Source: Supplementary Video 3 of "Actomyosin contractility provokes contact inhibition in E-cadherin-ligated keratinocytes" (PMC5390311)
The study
The authors ask how actomyosin activity and E-cadherin contacts affect proliferation of human HaCaT keratinocytes in crowded (confluent) culture, using drugs, antibodies, shRNA and magnetic beads.

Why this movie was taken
It follows an individual cell in a confluent culture under blebbistatin, which inhibits myosin II ATPase activity, to complement fixed-cell assays and wider-field time-lapse movies. Cells were cultured for 40 h after seeding at confluent density, pre-treated with 100 µM blebbistatin for 6 h, then filmed with the drug still present. This is a single small panel (118 by 118 pixels) of label-free phase contrast, so there are no fluorescent markers; grey levels reflect optical differences within and between cells. It was taken with a 20× air objective at 37 °C under far-red light, which limits phototoxicity and drug deactivation. One image every 5 min for 13 h (156 frames), played at 20 frames per second. No clock or scale bar is visible in the frames supplied; when the clip starts within the longer drug exposure is not stated.

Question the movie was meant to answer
How does a cell in a confluent culture behave over many hours with myosin II inhibited?

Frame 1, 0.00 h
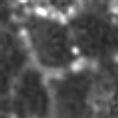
This is a confluent sheet of HaCaT keratinocytes, in which E-cadherin junctions bind each cell to its neighbours and couple their cortical actin. Myosin II normally pulls on that actin, keeping the contacts under tension. The motor also drives cortical rounding at mitosis and contraction of the cytokinetic ring, so blocking it could alter both the signals that restrain proliferation in a crowded sheet and the mechanics of division itself. Blebbistatin holds myosin II in a weakly actin-bound state without removing actin or cadherin. The cells have had at least 6 h in the drug, so the film probes how a cell behaves in an already relaxed sheet rather than the onset of inhibition.

The central cell appears to be in interphase: it is broad, low in contrast and polygonal, with none of the bright, rounded profile of a mitotic cell. Faint internal texture probably marks the nucleus and nucleoli, though its outline is not resolved. Neighbours surround it, so the sheet still looks cohesive without normal myosin II activity. Its borders are clear on most sides but faint toward one neighbour. The thick bright borders could be raised cell margins or narrow intercellular gaps, and the compact bright bodies vesicles or debris; phase contrast cannot separate these.

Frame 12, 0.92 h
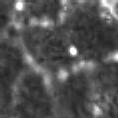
The central cell is still in interphase, and it is changing shape by moving its contacts rather than by rounding up. Its margin spreads toward the lower-left neighbour, while the cell above advances into its upper side. Because the compact bright body beside the cell barely moves, this is unlikely to be drift of the whole sheet. The shifts build up gradually over the hour, so the sheet remains mobile with myosin II inhibited. Actin polymerisation pushing thin protrusions forward probably drives this, since it does not need the motor, though passive displacement by neighbours could contribute.

The thick seam beneath the cell has shrunk to a rounded spot, with low-contrast cytoplasm now separating it from the side border. The upper seam has also broken into segments. Cells may be spreading over or closing narrow gaps there, or raised margins may be flattening; neither shows that E-cadherin contacts have been lost. No nuclear change or cleavage is visible.

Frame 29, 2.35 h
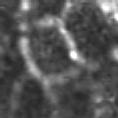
The central cell has become sharply delimited from its right-hand neighbour, with no sign of having divided. A short segment of margin appears beside the compact bright body at about 1.7 h and lengthens into a continuous border by 2.1 h, then brightens and meets the upper seam at a three-cell vertex. No rounding or condensed chromosomes precede it, so this is probably an existing contact becoming visible rather than a cleavage plane. Overlapping thin margins may have retracted or steepened, or a narrow gap may have opened; a thickening cell body would look similar. Phase contrast cannot show whether E-cadherin adhesion changed.

Below the cell, the rounded spot merges with neighbouring segments into a band reaching the side border, then dims. The earlier loss of that seam was therefore reversible, not lasting gap closure. Cell edges are still being remodelled over tens of minutes under blebbistatin, probably through actin turnover, while the cell remains in apparent interphase.

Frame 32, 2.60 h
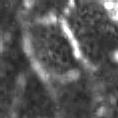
The central cell keeps changing its contact with the right-hand neighbour, and its cell-cycle stage can't be read from the frames. This border brightens step by step over 15 min until it is nearly as bright as the compact body at its lower end, then lengthens past that body. The left border dims slightly over the same period, so a general brightening of the image does not explain it. The margin here has probably steepened or thickened, or a narrow cleft has widened, possibly as osmotic or actin-driven changes redistribute cell volume without myosin II pulling. A first local step of rounding would look the same. Because the body now merges with the border, it may be part of the margin or cleft rather than loose debris.

Below the cell, the band condenses back into a rounded patch with a faint link to the side border, another reversal of the seam. The cell and its surroundings shift slightly together, so this is not directed migration. The grainier interior appears across the sheet at once and does not indicate chromosome condensation.

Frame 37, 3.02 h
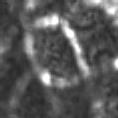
The central cell is drawing a continuous, sharper outline around itself, which may be the start of rounding. From 2.77 h the upper seam and the lower-left vertex brighten strongly, the lower end of the right-hand contact follows, and the left and lower borders gain a little, so most of the perimeter is steepening together. The cell's footprint does not shrink, so it would be thickening rather than contracting. In other cells, mitotic rounding combines osmotic swelling with cortical contraction (PMC7423972); swelling could still lift the margins when the motor is blocked. Interphase swelling or widening clefts would also fit, and no condensed chromosomes or furrow are visible.

The right-hand contact straightens and extends toward the lower margin, and its lower end swings inward over about 15 min. The compact body there spreads into the border and stops being distinct by about 2.85 h, supporting the idea that it was part of the margin or cleft. Dark curved lines in the right-hand neighbour from 2.94 h may be folds or overlapping margins; they are not identifiable here.

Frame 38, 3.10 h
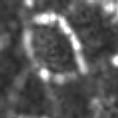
The central cell keeps its footprint in this 5 min step while its outline is slightly strengthened. The cell, its vertices and the bright bodies in surrounding cells all jump in the same direction by a similar amount, so this is displacement of the field, most likely of the stage, and not migration of this cell.

Once that jump is allowed for, the upper seam and the middle and lower parts of the right-hand contact gain brightness, and the upper part of that contact almost joins the seam, whose brightest part spreads toward the left. The left and lower borders change little and remain fainter. The upper and right margins are probably steepening or thickening, or narrow clefts there are widening, continuing the change seen since 2.77 h. Pre-mitotic thickening fits this as well as interphase swelling does: the cell's width and height are essentially unchanged, and its interior shows neither condensed chromosomes nor a cleavage furrow. A single step cannot establish a lasting trend.

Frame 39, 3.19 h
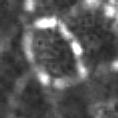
The central cell keeps its size while its margin goes on steepening unevenly around it. The field jumps back almost exactly as far as it had shifted in the previous step, so both moves were a brief stage displacement and not motion of the cell or sheet.

Beyond that shift, the two bright parts of the upper seam fuse into one thick segment. The uppermost stretch of the right-hand contact does the opposite and dims, leaving a compact bright segment midway, which gains brightness, and a smaller one at the lower end. A faint link now joins the lower-right corner to the lower border. The dimming is confined to that one stretch, while the faintest parts of the outline fill in, so the cell could be thickening overall with local changes of height or cleft width laid over it. Actin turnover or fluid moving between narrow intercellular spaces could cause the local part, though small focus changes could contribute. The altered interior texture shows no condensed chromosomes or furrow, so entry into mitosis is possible but unproven.

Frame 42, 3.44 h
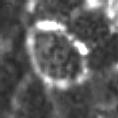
The central cell is rounding. Its polygonal outline becomes a smoother oval over 15 min, although its enclosed area hardly changes. The upper part of the right-hand contact brightens first, then joins the upper seam in one arc as this side bows outward. The lower-right corner then curves inward, and by 3.44 h the left border is narrower and sharper, joining the lower margin without the earlier compact spot.

The outline has been brightening since about 2 h and now has no faint stretch left, so a local change at one contact no longer explains it; the cell has most likely thickened all round. This is probably early, incomplete mitotic rounding. In other cells rounding relies on osmotic swelling as well as myosin II, and blebbistatin weakens the ability to sustain rounding pressure without removing it (PMC7423972), so a low, flattened oval is plausible here. Interphase swelling or partial detachment would also fit. The mottled interior shows no definite condensed chromosomes or metaphase plate, and there is no furrow, so mitotic entry is not proven.

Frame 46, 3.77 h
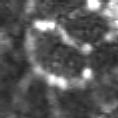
The central cell loses its rounded outline as its border with the upper-right neighbour folds inward, so the oval shape was brief. Its interior brightens and becomes striped at 3.52 h, with several roughly parallel light and dark lines running toward that border, then fades back by 3.69 h. The border breaks up and indents from about 3.61 h, becoming a continuous concave margin by 3.77 h, while the right-hand corners become compact bright spots.

The stripes are too many and too even to be read as one chromosome plate or two separating sets, and may be folds or optical fringes from a thickened cell. The timing says more: an inward fold that follows rounding within about 20 min fits the start of a cleavage furrow. In other cells, furrowing usually needs myosin II; residual motor activity or polar spreading could give a partial furrow. The neighbour bulging into a soft cell as it respreads fits equally well so far. The lower margin opposite brightens but shows no clear matching furrow, and no daughters are visible.

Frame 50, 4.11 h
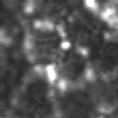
The central cell is now probably dividing: its margins indent from two opposite sides, pinching it into an upper-left and a lower-right lobe. The fold on the upper-right side stays continuous at 3.86 h, breaks up by 3.94 h and condenses into a bright spot that moves inward. From 4.03 h the lower-left margin answers with a wedge pointing toward it, and by 4.11 h the gap between them has shrunk by roughly 40% since 3.94 h. A faint, grainy band spans it, perhaps the midzone or a forming boundary.

This matching ingression, coming soon after the cell rounded, weakens my earlier alternative of a neighbour bulging in and makes mitosis the best reading, although no chromosomes are resolved.

Furrowing despite blebbistatin could reflect residual myosin activity. Protrusion at the poles can also drive it in adherent cells: models of myosin II-null amoebae furrow this way (PMC3343096). Crosslinking by a disabled motor is less certain, since motor-dead myosin fails to support cytokinesis in worm embryos (PMC6857588). The lobes are not yet fully separated, so ingression could still fail.

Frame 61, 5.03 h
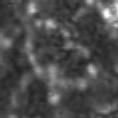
The central cell brings its two indentations almost together, then loses the furrow. The lower-left wedge enlarges until about 4.4 h, and between 4.3 and 4.6 h a bright link nearly joins it to the opposite notch, marking out a compact lower-right lobe and strengthening the case for cytokinesis. By 4.70 h only a thin line remains, the wedge tip has drawn back and the gap has reopened. By 4.95 h the gap is about as wide as at 3.94 h, before the wedge formed, and the former midzone is hardly brighter than the lobes beside it. At 5.03 h the wedge is a faint patch in a low-contrast, mottled region without a traceable border.

The furrow therefore ingressed for about half an hour and then regressed, which fits cytokinesis failing for lack of myosin II. In HeLa cells blebbistatin blocks cytokinesis and leaves multinucleate cells (PMC4886532). Daughters that separated and respread over a flat, low-contrast contact are still possible: the upper-right notch remains visible and no paired nuclei are resolved, so one binucleate cell is likely rather than established.

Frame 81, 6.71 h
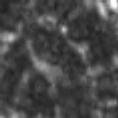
The central cell most likely loses its furrow and relaxes back into one outline, so failed cytokinesis now looks likelier than completed division. From 5.28 h the lower-left wedge merges into the lower margin. The opposite notch opens out, and by 5.87 h the upper-right border runs almost straight past the former midzone to the right-hand corner. One elongated outline then encloses both lobes, with no traceable border between them. In other cells, blebbistatin often lets a furrow ingress without stabilising it, leaving a binucleate cell. No paired nuclei are resolved here, however, and flat daughters with an overlapping contact, or a reversible indentation without mitosis, still fit.

After 6.12 h the lower-left margin broadens into a smooth, intermediate-grey patch, while the lower border fades. This may be a thin spreading lamella or a widening intercellular space. By 6.71 h the upper-right border has a bright, angled corner, perhaps from neighbours shifting. These later changes reshape the margins without showing a renewed cleavage plane.

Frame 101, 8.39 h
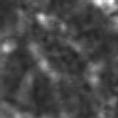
The central cell keeps a single elongated outline, with no cleavage plane returning, which adds some support for failed cytokinesis. Both former furrow sites now lie along fairly straight margins. On the upper-right side, the angled corner is gone by 6.96 h and the border forms an almost continuous beaded line at 7.30 h, then fragments and fades. No lasting boundary crosses the cell, although other contacts in this sheet have reappeared within tens of minutes. A binucleate cell is therefore plausible, but the mottled interior does not resolve two nuclei, and a flat contact between daughters could still be missed.

The smooth lower-left patch narrows from 7.55 h into a straight, patchy seam by 8.14 h. It was thus a reversible feature, probably a thin lamella withdrawing or a cleft closing. To the left, the upper neighbour's lower margin advances downward while the bright seam there shortens into a compact spot. Neighbours evidently still exchange territory under blebbistatin, probably through actin-driven spreading.

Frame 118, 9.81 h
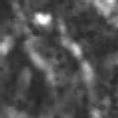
The central cell regains distinct long sides but still shows no cleavage plane, which is what a single cell left by failed cytokinesis would look like. Its upper-right border is faint and broken until about 8.9 h. A thin line then links it to the right-hand corner at 9.06 h, the upper stretch breaks up again at 9.31 h, and by 9.56 h the border is a thick curved seam that brightens further. The corner's compact bodies are absorbed into this seam, as happened at this cell's right-hand contact near 2.85 h. The opposite seam also thickens, so both margins have probably steepened or their clefts widened, perhaps as cell volume shifts.

A faint lower border crosses between the seams at 9.56 h and fades by 9.81 h, so the cell's lower limit remains uncertain. Several dark spots inside it at 9.81 h could be nucleoli, but no nuclear outline shows whether there are one or two nuclei. The bright body at the upper vertex enlarges from 9.56 h, possibly a rounded cell fragment or a local pocket between cells.

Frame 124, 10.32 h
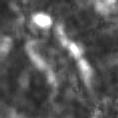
The central cell is gradually becoming more sharply bounded along its sides, with no new furrow or dividing boundary. Its upper-right border brightens strongly, most clearly from 10.06 h, and its middle and lower parts shift slightly inward. The opposite border shifts outward by about as much, so the cell moves a little sideways without narrowing. That side also curls more clearly over the cell's upper end, whereas the lower limit stays open. The interior brightens by nearly a fifth and turns slightly grainier while neighbouring cells keep their grey level, so a general contrast change is excluded. The cell is probably thickening; a widening cleft beside the upper-right neighbour could explain the border but not the interior. Swelling, contraction or early stress could each do this.

The dark internal spots at 9.81 h fade within about 10 min, which weakens my suggestion that they were nucleoli and leaves nuclear number unresolved. The notched bright body above the cell fills into a smooth oval by 10.23 h, as a rounding cell fragment or swelling fluid pocket might.

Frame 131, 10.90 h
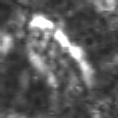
The central cell is turning bright and grainy throughout, which suggests that it is thickening and probably under stress. Over this half hour its interior brightens by about a fifth and its grain coarsens by about half, while neighbouring cells do not change. Its upper end closes into a steep, rounded cap as the upper stretch of its right-hand border brightens and widens step by step from 10.40 h. The bright oval above also spreads and flattens along its underside by 10.74 h. It now nearly meets this border and follows the cell's upper edge, so a steep margin or widened cleft is now likelier than the cell fragment I suggested.

The faint curl that had closed the cell's upper end fades, and mottled cytoplasm seems continuous up to the cap. The cell may have extended there, or the curl may have been an internal fold. The lower end stays open and the cell stays elongated, unlike the smooth oval at 3.44 h. A new mitotic entry is therefore less likely than granular cytoplasm, crowded organelles or the onset of degeneration, but no chromosomes, plate or furrow are resolved.

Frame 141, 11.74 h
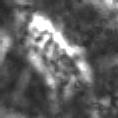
The central cell is probably degenerating: it brightens further, coarsens inside and begins to shrink, without rounding as a whole. Its interior is now about half as bright again as at 10.32 h and its grain roughly twice as strong, while the neighbours are unchanged. The right-hand border has drawn inward by about a tenth of the cell's width since 10.40 h, and the opposite border has hardly moved outward. The cap and the upper right-hand border, separate at 10.90 h, join into one steep margin from about 11.3 h. Lower down, the middle bulge dims and a gap opens by 11.49 h, leaving an isolated segment below.

Beneath the cap, a curved bright band flanked by dark bars sharpens from 11.32 h and persists to 11.74 h. This favours my suggestion that the earlier curl was an internal fold. The bars could instead be condensed chromatin, but they do not clearly separate over roughly 25 min and no furrow forms. Membrane ruffles or vacuoles also fit. There is no fragmentation yet, so drug stress short of death remains possible. Nuclear number remains unresolved.

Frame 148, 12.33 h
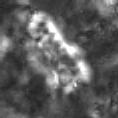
The central cell goes on degenerating, probably toward death, as it closes off its previously open lower end and the thick cap at its upper end hollows into a small, rounded lobe. A margin sharpens across the lower end from about 11.83 h and resolves into two bright patches by 12.16 h, so most of the cell now has a boundary. It isn't a mitotic sphere: it stays elongated, its lower-left side softens, and its cytoplasm is about three times as coarse as that of its neighbours.

The cap recedes from its inner side from 11.91 h, exposing dark cytoplasm or a cavity, and by 12.33 h a bright rim surrounds it. The curved band beneath persists throughout and now forms the lobe's base. This favours a lasting fold or compartment over separating chromosomes, which would not hold their arrangement for about an hour. A vacuole, a bleb of soft cortex or an overlapping neighbour would fit. The band could instead be a boundary cutting off a small, unequal daughter, but no matching furrow closes on it. The extra coarseness in the last frame appears across the sheet, so nuclear number remains unresolved.

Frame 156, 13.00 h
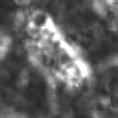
The central cell is probably dying: its cytoplasm breaks into coarse, bright granules and it draws its lower end into a compact lobe, reversing part of the closure seen at 12.33 h. The left of the two bright patches there breaks up by 12.75 h and leaves a thin seam. By 12.92 h the other end margin lies further inward, and the right-hand border, now nearly continuous, curls around a bright internal body that becomes granular by 13.00 h. The neighbours stay flat and dark, so this is the fate of one cell and not of the sheet.

At the upper end, the cavity resolves into a round, dark, thin-rimmed compartment, which favours a vacuole or fluid-filled bleb. The band beneath it breaks into granules from about 12.66 h, so it was less lasting than I suggested.

In a wider culture under the same drug, rounded cells turn just as bright and granular, and some then shrink and collapse. Here the film ends before detachment or fragmentation, so the type of death is unknown. Two separate daughters never appear; failed cytokinesis followed by degeneration is the simplest account, with nuclei unresolved.

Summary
Myosin II normally tensions the cortical actin that E-cadherin couples between keratinocytes, and it powers the cytokinetic furrow. With its ATPase inhibited, this HaCaT sheet stays cohesive but mobile. Neighbours exchange territory, and margins fade and return over tens of minutes, probably through actin turnover and shifts in cell height or cleft width.

The central cell begins broad, flat and polygonal (0.00 h). From about 2 h its whole outline brightens without a change in area, and it becomes oval at 3.44 h, probably a low mitotic rounding. Opposed indentations pinch it into two lobes by 4.11 h and nearly meet between 4.3 and 4.6 h. The furrow then reopens from 4.70 h, leaving one elongated outline by about 5.9 h. No cleavage plane returns. After about 10 h the cell brightens and turns coarsely granular while its neighbours do not change; its right side draws in, a round, dark compartment forms, and its lower end retracts by 13.00 h. The simplest reading is a failed cytokinesis followed, some six hours later, by degeneration and probable death. Chromosomes and nuclei are never resolved.

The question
The movie answers the question for one cell. With myosin II inhibited, it keeps remodelling its shape and borders for hours (0.00 and 3.10 h), rounds weakly (3.44 h), starts a furrow (4.11 h) that comes close to meeting, and then loses it (4.70 to 5.87 h). It persists as one body and then degenerates (10.32 to 13.00 h). This agrees with blebbistatin blocking cytokinesis in HeLa cells (PMC4886532). Binucleation would follow if chromosomes had separated, but I saw no paired nuclei, and flat daughters with a hidden contact remain possible. One cell cannot show whether blebbistatin changes proliferation rate, or whether the failed division caused the death: bright, granular cells also appear in the DMSO film.

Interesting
First, the cell indents from both sides despite the drug (3.77 to 4.6 h), then relaxes. Residual motor activity or daughters crawling apart might start a furrow that cannot be stabilised; crosslinking by disabled myosin is less certain (PMC6857588). I am confident of the ingression and its reversal, and fairly sure of mitosis. Labelled histone, membrane and anillin, with washout and drug-dose series, would test it.

Second, border contrast shifts locally and reversibly, sometimes in opposite directions on adjoining contacts (3.19 and 11.49 h). Low tension might let cell volume or intercellular fluid redistribute. I am confident of the shifts but not their cause. Confocal height maps, a dye in the intercellular space and tagged E-cadherin would separate thickness, cleft width and adhesion.

Third, the cell degenerates hours after the furrow is lost (10.32 to 13.00 h). Failed division might have doomed it, but in other mammalian cells failed cytokinesis alone need not stop the cycle (PMC554097), and blebbistatin is itself toxic over long exposure, even unlit (PMC4886532). I am fairly confident of degeneration, not of its cause or type. Longer filming of many cells with caspase, membrane-integrity and chromatin reporters, comparing divided with undivided cells and vehicle with inactive enantiomer, would distinguish these.

